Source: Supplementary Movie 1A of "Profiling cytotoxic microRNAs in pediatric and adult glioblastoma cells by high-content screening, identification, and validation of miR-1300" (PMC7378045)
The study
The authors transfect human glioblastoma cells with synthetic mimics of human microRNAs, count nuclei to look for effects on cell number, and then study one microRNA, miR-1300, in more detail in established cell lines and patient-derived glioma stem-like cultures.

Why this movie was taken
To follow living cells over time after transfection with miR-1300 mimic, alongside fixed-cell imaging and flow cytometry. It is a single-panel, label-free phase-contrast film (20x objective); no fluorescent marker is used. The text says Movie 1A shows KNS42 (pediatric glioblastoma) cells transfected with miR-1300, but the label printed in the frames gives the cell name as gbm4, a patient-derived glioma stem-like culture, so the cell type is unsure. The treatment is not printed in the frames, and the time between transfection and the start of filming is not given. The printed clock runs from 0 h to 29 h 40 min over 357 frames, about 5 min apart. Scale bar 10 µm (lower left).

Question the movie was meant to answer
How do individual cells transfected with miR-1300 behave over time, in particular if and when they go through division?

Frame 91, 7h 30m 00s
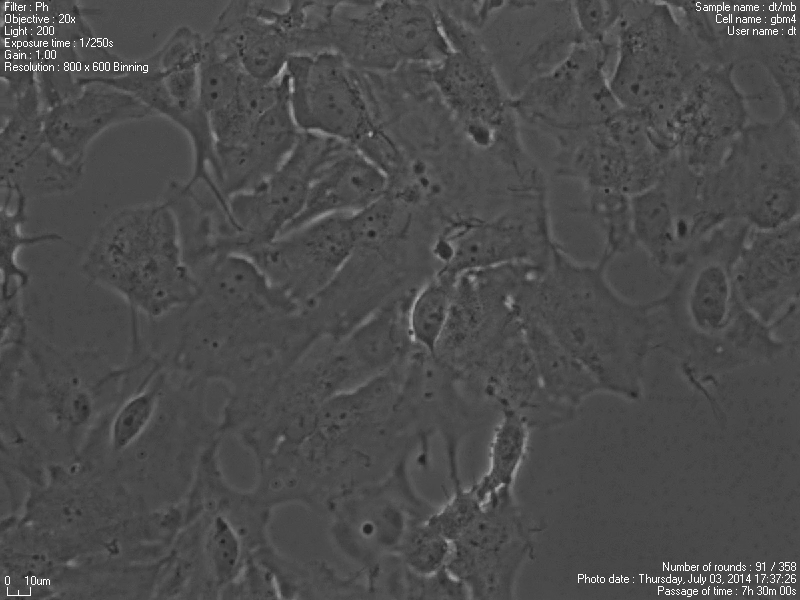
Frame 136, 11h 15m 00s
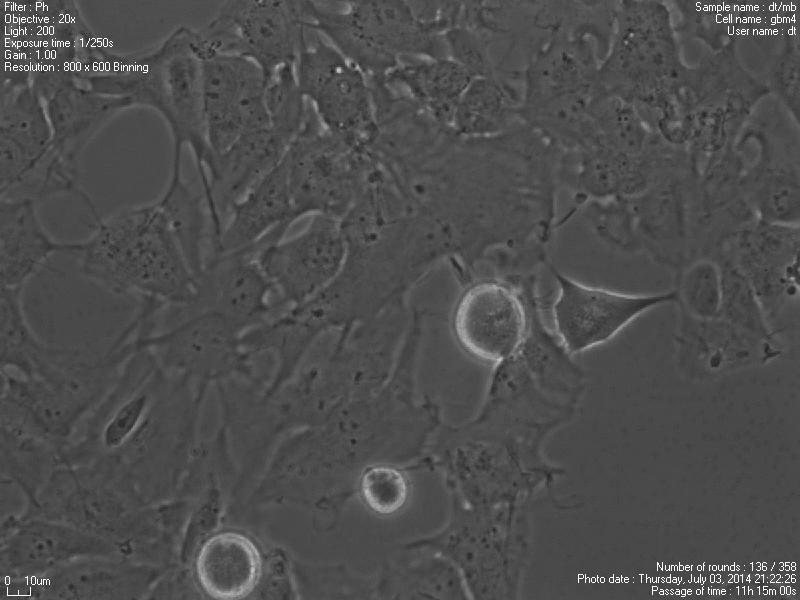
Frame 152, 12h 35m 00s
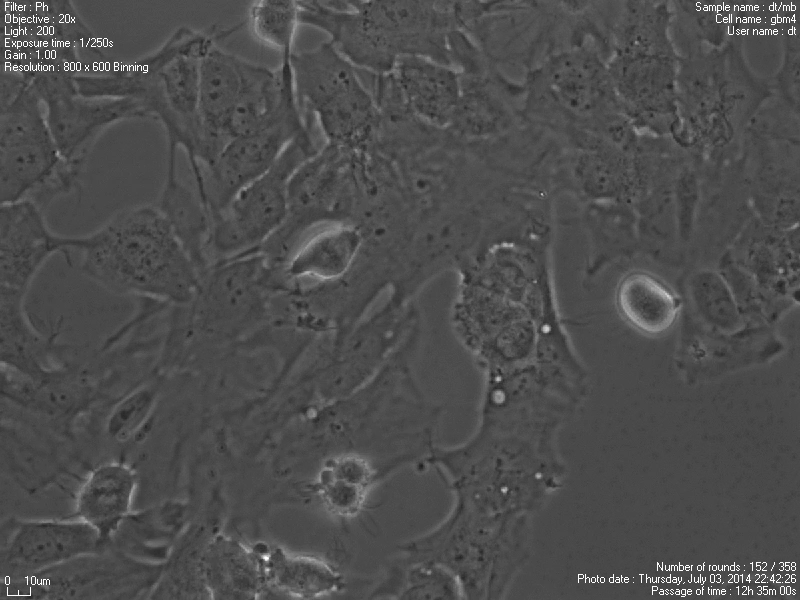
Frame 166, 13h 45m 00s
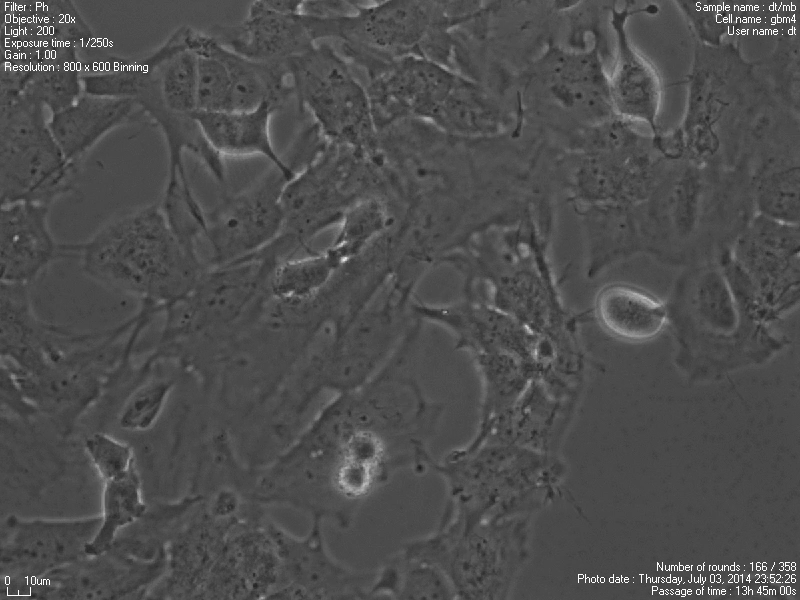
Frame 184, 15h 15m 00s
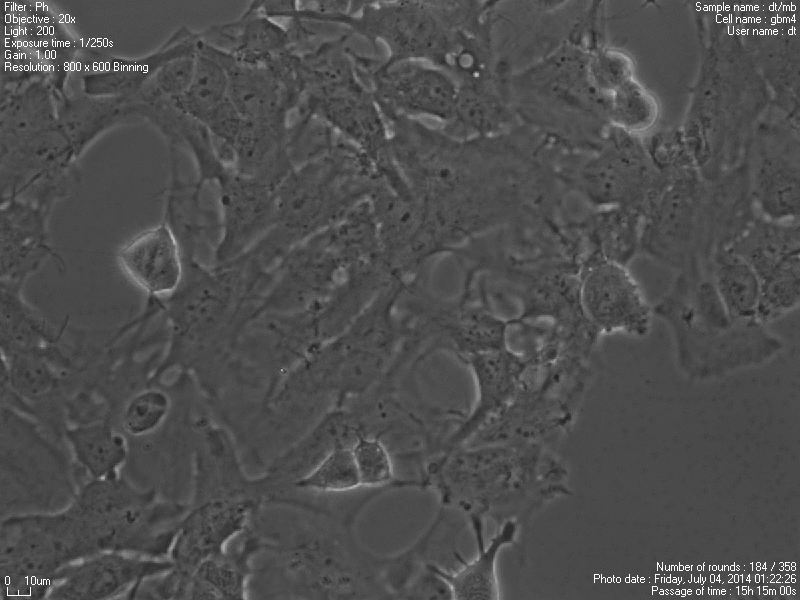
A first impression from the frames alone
Three-lobed cleavage collapses back into one apparently multinucleate mass. Seen: branched dark bars at 10h00-10h35, a large sphere, three lobes at 11h35-11h40, then merging within about 20 min into one blebbing mass with several rounded nucleus-like outlines by 12h35. Unlike the later central cell, the lobes do not stay apart. Inference: multipolar anaphase furrows ingress but cannot be kept, raising ploidy in one step. A flat neighbour could supply one outline.

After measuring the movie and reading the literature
Three-way division flattens, then borders partly return
One large brain-tumour cell pinched into three parts that flattened together within half an hour, and a clear border then returned around one part, while whether the other two nuclei share one cell could not be settled.

Three tests the claim needs cannot be run on this film: membrane continuity, spindle-pole number and comparison with a scrambled mimic. What follows concerns one cell.

A large glioma cell with one oval nucleus (frames 104-116) loses its nuclear outline near frame 118, shows a Y-shaped dark plate at 121-128, rounds up, and at frame 140 breaks into three blebbing lobes. Y plate plus three lobes is what a tripolar mitosis looks like in phase contrast; the three poles are inferred. At frame 141 the furrows score 29-39 on a bright-line measure, against 11.6 for the 95% level inside the undivided mother.

Within 15-20 min the notches fade, and at 144-147 the lobes form one flattened, blebbing mass, as the first reader saw. Three nuclei are visible by 150-156. The reader stopped there. From about frame 152 a bright border returns around the upper nucleus and persists to frame 203, and that nucleus moves away, from about 35 to 103 pixels. So the lobes do not end as one mass in the only cell where this was followed.

The other two nuclei are undecided. The line between them is mostly at the null level to frame 209 and at 246-265, which suggests a shared cell, but it is above null at 213-238 (12.6-17.1), and short bright notches appear at 166-188. Controls limit the measure: it finds a border with a flat neighbour in 98% of samples, but presumed borders in another freshly divided cell in only 64%, and random spots in the monolayer exceed the null 27% of the time. I put one binucleate cell at about 45% and three separate daughters at about 40%. Nuclei were placed by hand.

In Movie 1A, 2 cells cleave into three clear lobes; in the other the lobes stay apart. Movie 1B has one ambiguous case, and both films print the same gbm4 label, although the text names KNS42 and U251.

The source paper states that these cells start mitosis normally, fail late cytokinesis and become multinucleated, and it scores nuclei per cell. Three-way division was not described in the passages and figures examined. PMC4891019 reports division into three cells followed by fusion giving two daughters, so the phenomenon is already known. What remains is a correction of the reader's end point and a one-cell caveat to 'initiated mitosis normally'.

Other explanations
1) Three separate daughters that only abut or overlap while respreading (about 40%). For: T border returns; M-L line at 213-238 and notches at 166-188; weak borders are often missed by the measure. Against: M-L at null in most other frames; the 213-238 line could be an overlying process or neighbour's edge. 2) The reader's version, one trinucleate cell that stays merged (about 7%). For: no clear border around T at 145-151. Against: persistent T border and T moving away; needs late re-separation, which phase contrast cannot exclude. 3) One outline is a flat neighbour's nucleus (about 7%). For: flat granular cell below, overlapping cells. Against: three nuclei appear inside the contour of the mother's mass at 149-152. 4) Artefact (about 1%): no duplicate or jumped frames; furrows far above the single-nucleus null.

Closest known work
PMC4891019 (opened at keyword passages) is nearest: time-lapse of chrysotile-treated RPE-1 and LC-HK2 cells; multipolar mitoses give 2-4 daughters 'often followed by cell fusion', including division 'in three cells followed by cell fusion generating two daughter cells'. Same sequence as our favoured reading; differs in cell type and treatment, and mothers there were often multinucleated. What is left as new: only that one such event occurs in a glioma film of miR-1300-treated cells. PMC2289843 (opened): multipolar segregation in cancer and HEK293 cells; no furrow loss in the passages read. PMC6721694 (opened): heat-induced cytokinesis failure and fusion giving polyploid cells that later divide multipolarly; reverse order. PMC8306299 (opened): multipolar spindles in drug-treated U251 and U87 glioblastoma cells, and mitotic exit without segregation. PMC5438690 and PMC9957731: abstracts only.

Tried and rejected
Complete merger as the end state was rejected after following the cell past frame 152. My own earlier 60% for a binucleate M-L daughter was cut to 45% after a check showed missed borders and an M-L line at 213-238. Automated rounding detection missed or fragmented many events, including the target, so no division rate is given. A first ridge measure with unequal search length gave a similar ordering. Movie 1B gave no clean match.

